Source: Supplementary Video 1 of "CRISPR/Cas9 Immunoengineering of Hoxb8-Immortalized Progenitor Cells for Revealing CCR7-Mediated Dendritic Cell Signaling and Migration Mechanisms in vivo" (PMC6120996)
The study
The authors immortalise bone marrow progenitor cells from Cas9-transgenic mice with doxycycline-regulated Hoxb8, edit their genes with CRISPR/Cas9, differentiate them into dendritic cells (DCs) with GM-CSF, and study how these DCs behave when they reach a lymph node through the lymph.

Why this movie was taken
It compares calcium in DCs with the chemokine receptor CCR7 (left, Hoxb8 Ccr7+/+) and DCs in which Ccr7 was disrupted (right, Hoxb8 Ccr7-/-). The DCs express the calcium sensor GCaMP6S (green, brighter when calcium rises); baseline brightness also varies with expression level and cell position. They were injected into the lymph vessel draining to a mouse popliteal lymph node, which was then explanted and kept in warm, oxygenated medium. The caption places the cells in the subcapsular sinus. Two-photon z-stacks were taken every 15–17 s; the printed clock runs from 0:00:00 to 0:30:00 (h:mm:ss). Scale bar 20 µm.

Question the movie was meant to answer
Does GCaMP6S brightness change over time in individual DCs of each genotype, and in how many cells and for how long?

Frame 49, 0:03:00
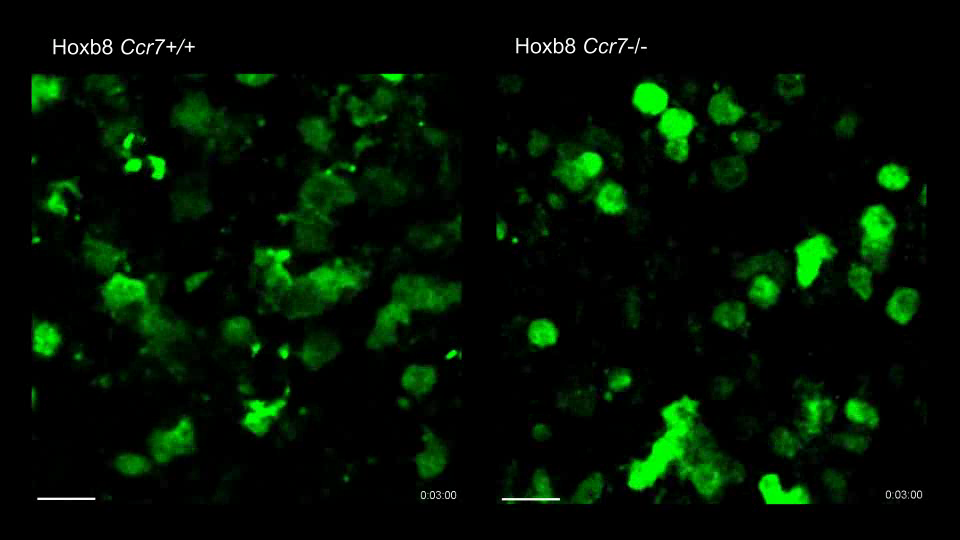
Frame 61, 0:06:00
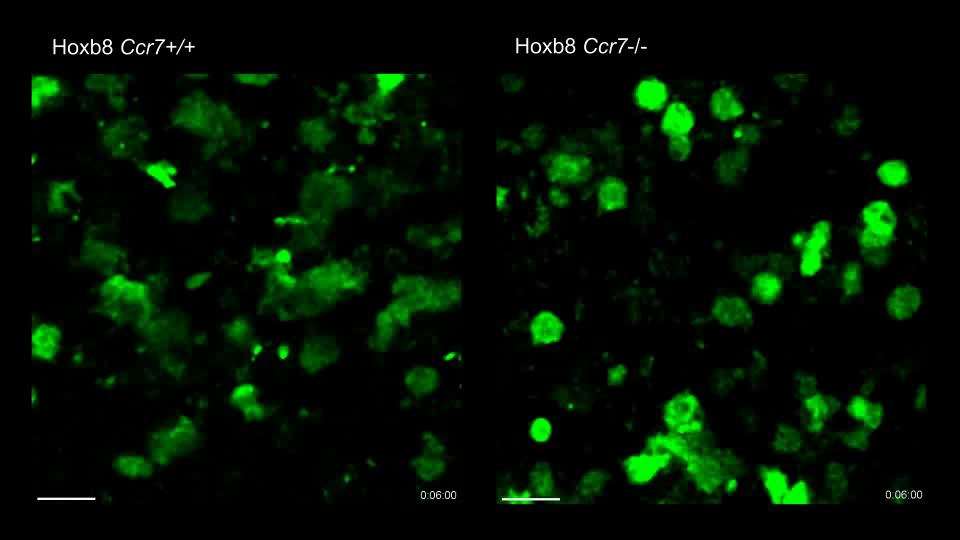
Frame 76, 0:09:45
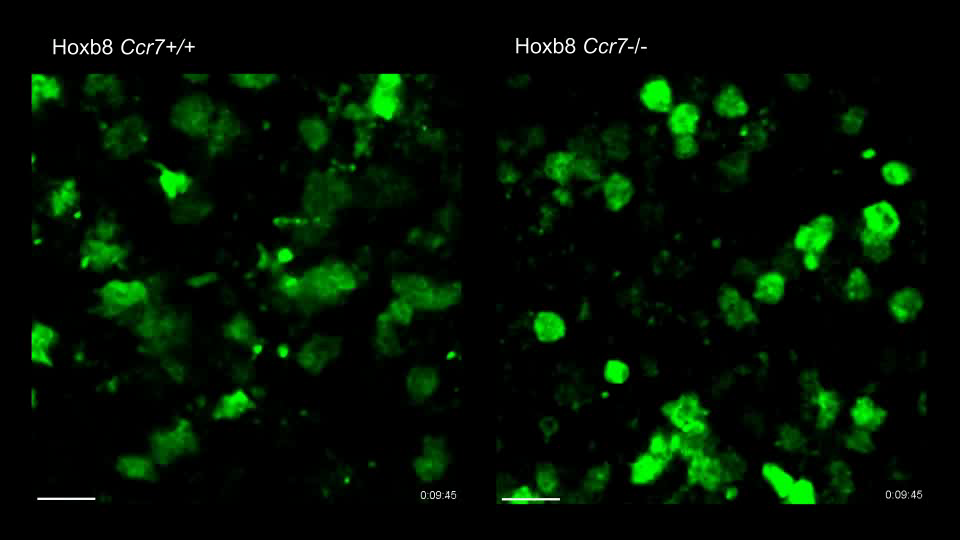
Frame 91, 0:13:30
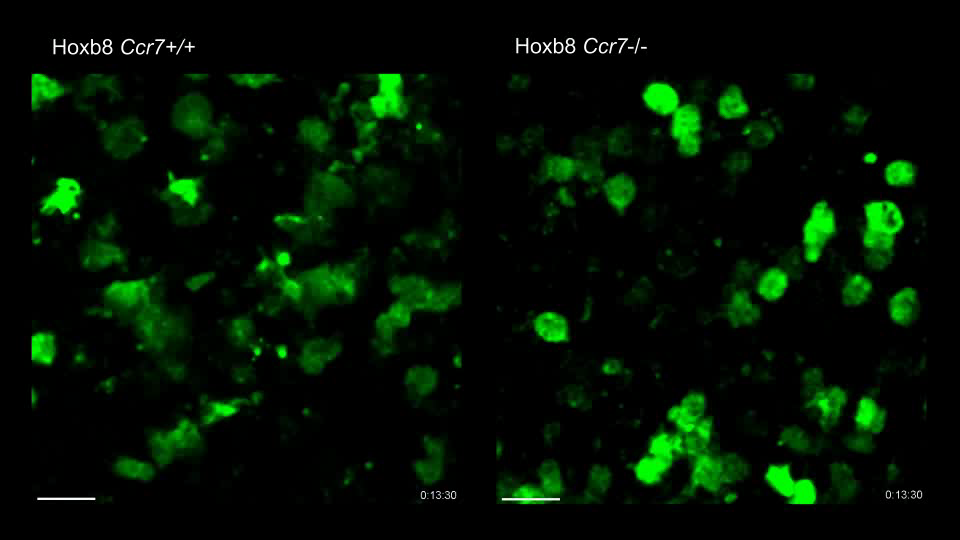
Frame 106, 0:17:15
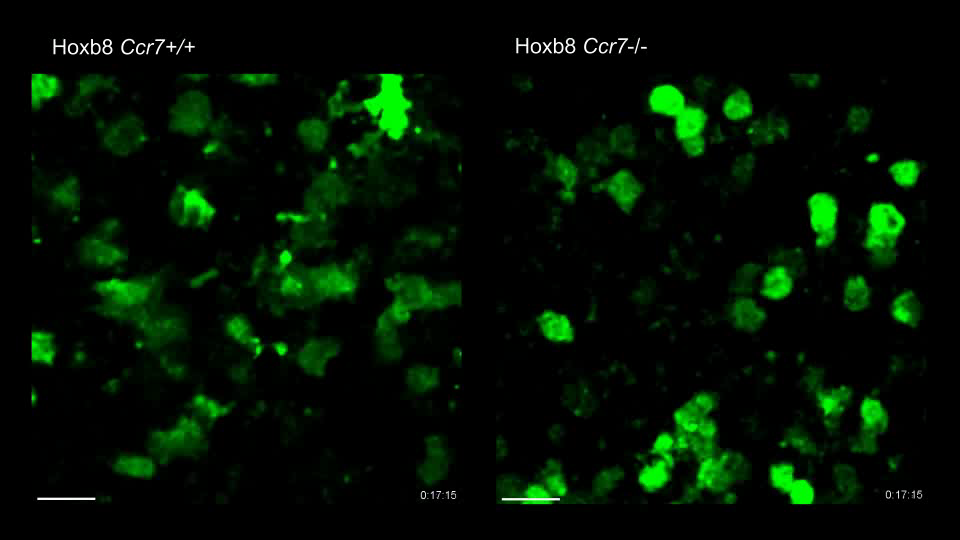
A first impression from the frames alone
One Ccr7+/+ DC fires a dozen or more irregular calcium pulses, goes silent for about six minutes, then resumes as it compacts. In the frames, this dim cell reaches near-saturating GCaMP6S signal for about one stack at 0:45, 13:30, 18:15, 20:00 and other times. It falls back each time without leaving its place. It is quiet from about 20:00 to 26:15, then pulses at 26:15, 26:45-27:00, 28:00 and 29:00 while shrinking to a small rounded body and no longer returning fully to its earlier dim level. Repeated recovery argues against simple overload. Inference: an excitable cell near its firing threshold whose late pulses accompany, or drive, contraction. A single round of chemokine sensing does not readily explain pulse, silence and renewed pulsing with a shape change.

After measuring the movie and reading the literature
One dendritic cell flickers with calcium, then rounds
One normal dendritic cell in a mouse lymph node gave about two dozen brief calcium flashes in half an hour, with a weaker but not silent spell, and became smaller and rounder near the end, with no sign that each flash made it contract.

Three things cannot be tested with this movie: whether depth movement contributes (the dTomato channel is not shown), whether the cell dies after 30:00, and what triggers the signals. Everything below concerns one cell.

A Ccr7+/+ dendritic cell near the left field edge repeatedly brightens in its calcium sensor and recovers in the next 15-s stack. Tracking in all 121 stacks gave 24 pulses above 1.6x baseline, 15 of them above 2x, and all 15 of those are one stack wide. Three neighbouring cells and the rest of the panel stay flat at those moments. One adjacent particle does brighten with the cell, most simply because the enlarged outline overlaps it. Large pulses are therefore most likely real calcium transients.

The six-minute silence does not hold. Two weaker events fall within it, and a gap that long between the strongest pulses occurs in 26-38% of random orders. An apparent regularity of spacing also vanished with a matched null.

The late rounding is visible, but its size depends on the outline: 38-39% smaller with four brightness-relative thresholds, only 4-11% with three fixed ones. Shrinkage seems to start before the 26:15 pulse, clearly in two of seven settings, partly in three, not in two. A lobe that lights up at 26:15 may be a process that was dim rather than gone. So the order is suggestive only.

Do pulses cause contraction? Of 17 pulses with quiet stacks on both sides, 8 were followed by a smaller and 8 by a rounder outline, no more than chance or pulse-free windows. This disfavours contraction with each pulse; a slow effect is still possible. The event rate after 26 min is about that of the first ten (4 in 4 against 11 in 10).

The paper plots repeated signals, up to about 52 per cell and often one stack long, in Fig. 11D,E. Fig. 11A, from this movie, marks four other cells, and Fig. 10 shows only a population response to CCL21. Pauses and shape are not analysed in the passages read. In fish wound macrophages, repetitive 15-s transients are followed by rounder, slower cells; that short-term rounding was not found here.

Conclusion: repetitive calcium transients in one lymph-node DC, a new case of a known kind. 'Excitable near threshold' is untested, 'silence' is not supported, and 'pulses drive contraction' is disfavoured. The authors' dTomato tracks, scored for area and depth against pulse rate, would settle what is left.

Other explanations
1. Pulses drive contraction: about 10%. Against: 8 of 17 testable pulses had a smaller area and 8 of 17 a rounder outline after than before (+-15 s); in pulse-free windows 20 of 34 became rounder. At +-30 s 8 of 11 became rounder, against 23 of 35 pulse-free. Shrinkage may precede the 26:15 pulse. For: late pulses and small size coincide; a 1.6x event at 24:00-24:15 precedes shrinkage. A slow cumulative effect is not excluded.

2. Contraction, stress or early death alters late activity: about 20%, overlapping with the leading reading. For: raised signal between pulses after 28:30, rounded body. Against: full recovery at 28:15; event rate after 26:15 (4 in 4 min) is like the first 10 min (11 in 10), so no higher rate. Death cannot be tested.

3. Depth movement or display artefact for the large pulses: under 5%. Against: outline brightens and recovers in one stack, neighbours flat, pulses on keyframes (76, 91) and off them (40, 45, 51, 58, 110). Needs dTomato to close. Events of 1.4-1.6x are less secure, and late brightness is partly compaction.

4. A distinct pulse-silence-pulse programme: about 5%. Against: 2 events in the gap; gap unremarkable in 26-38% of shuffles.

5. One round of CCR7 sensing: does not by itself give repeated pulses; Fig. 10 shows a single population transient after CCL21. Oscillation under sustained ligand is untested; Fig. 11D finds no significant genotype difference in signals per responding cell.

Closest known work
PMC6120996 (source, opened): nearest for the pulses; same movie, up to about 52 signals per cell. 

PMC13206805 (passages opened): nearest for pulses with shape. GCaMP macrophages at fish wounds, one stack per 15 s; repetitive whole-cell transients averaging about 15 s in zebrafish; rounder and slower after transients; ER stores contribute; SKF-96365 and apyrase lower frequency. Same: duration, repetition, imaging interval. Differs: species, cell, wound; and the rounding within 15-30 s after a transient was tested here and not found (8 of 17 and 8 of 11, no more than in pulse-free windows).

PMC4824159 (review, passages opened): store-operated entry in phagocytes; its role in DC migration unknown.

PMC12354650 (abstract only): spontaneous calcium oscillation in neutrophil-like cells. PMC8487646 (abstract only): lysosomal calcium and myosin II in migrating DCs.

Left as new: only a description of one DC that pulses and later rounds.

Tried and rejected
Global flicker, repeated frames, keyframes as cause of pulses: rejected. Six-minute silence as unusual: rejected with simple and no-adjacent shuffles. Regular spacing: withdrawn after the matched null. Per-pulse shrinkage or rounding: not found. Shrinkage first: kept only as suggestive after the 7-threshold check. Other pulsing cells: withdrawn as support after inspecting two sites; no genotype comparison is drawn. Clock montage unreadable and unused. Searches on ATP/P2X7 and Orai gave no closer imaging precedent.

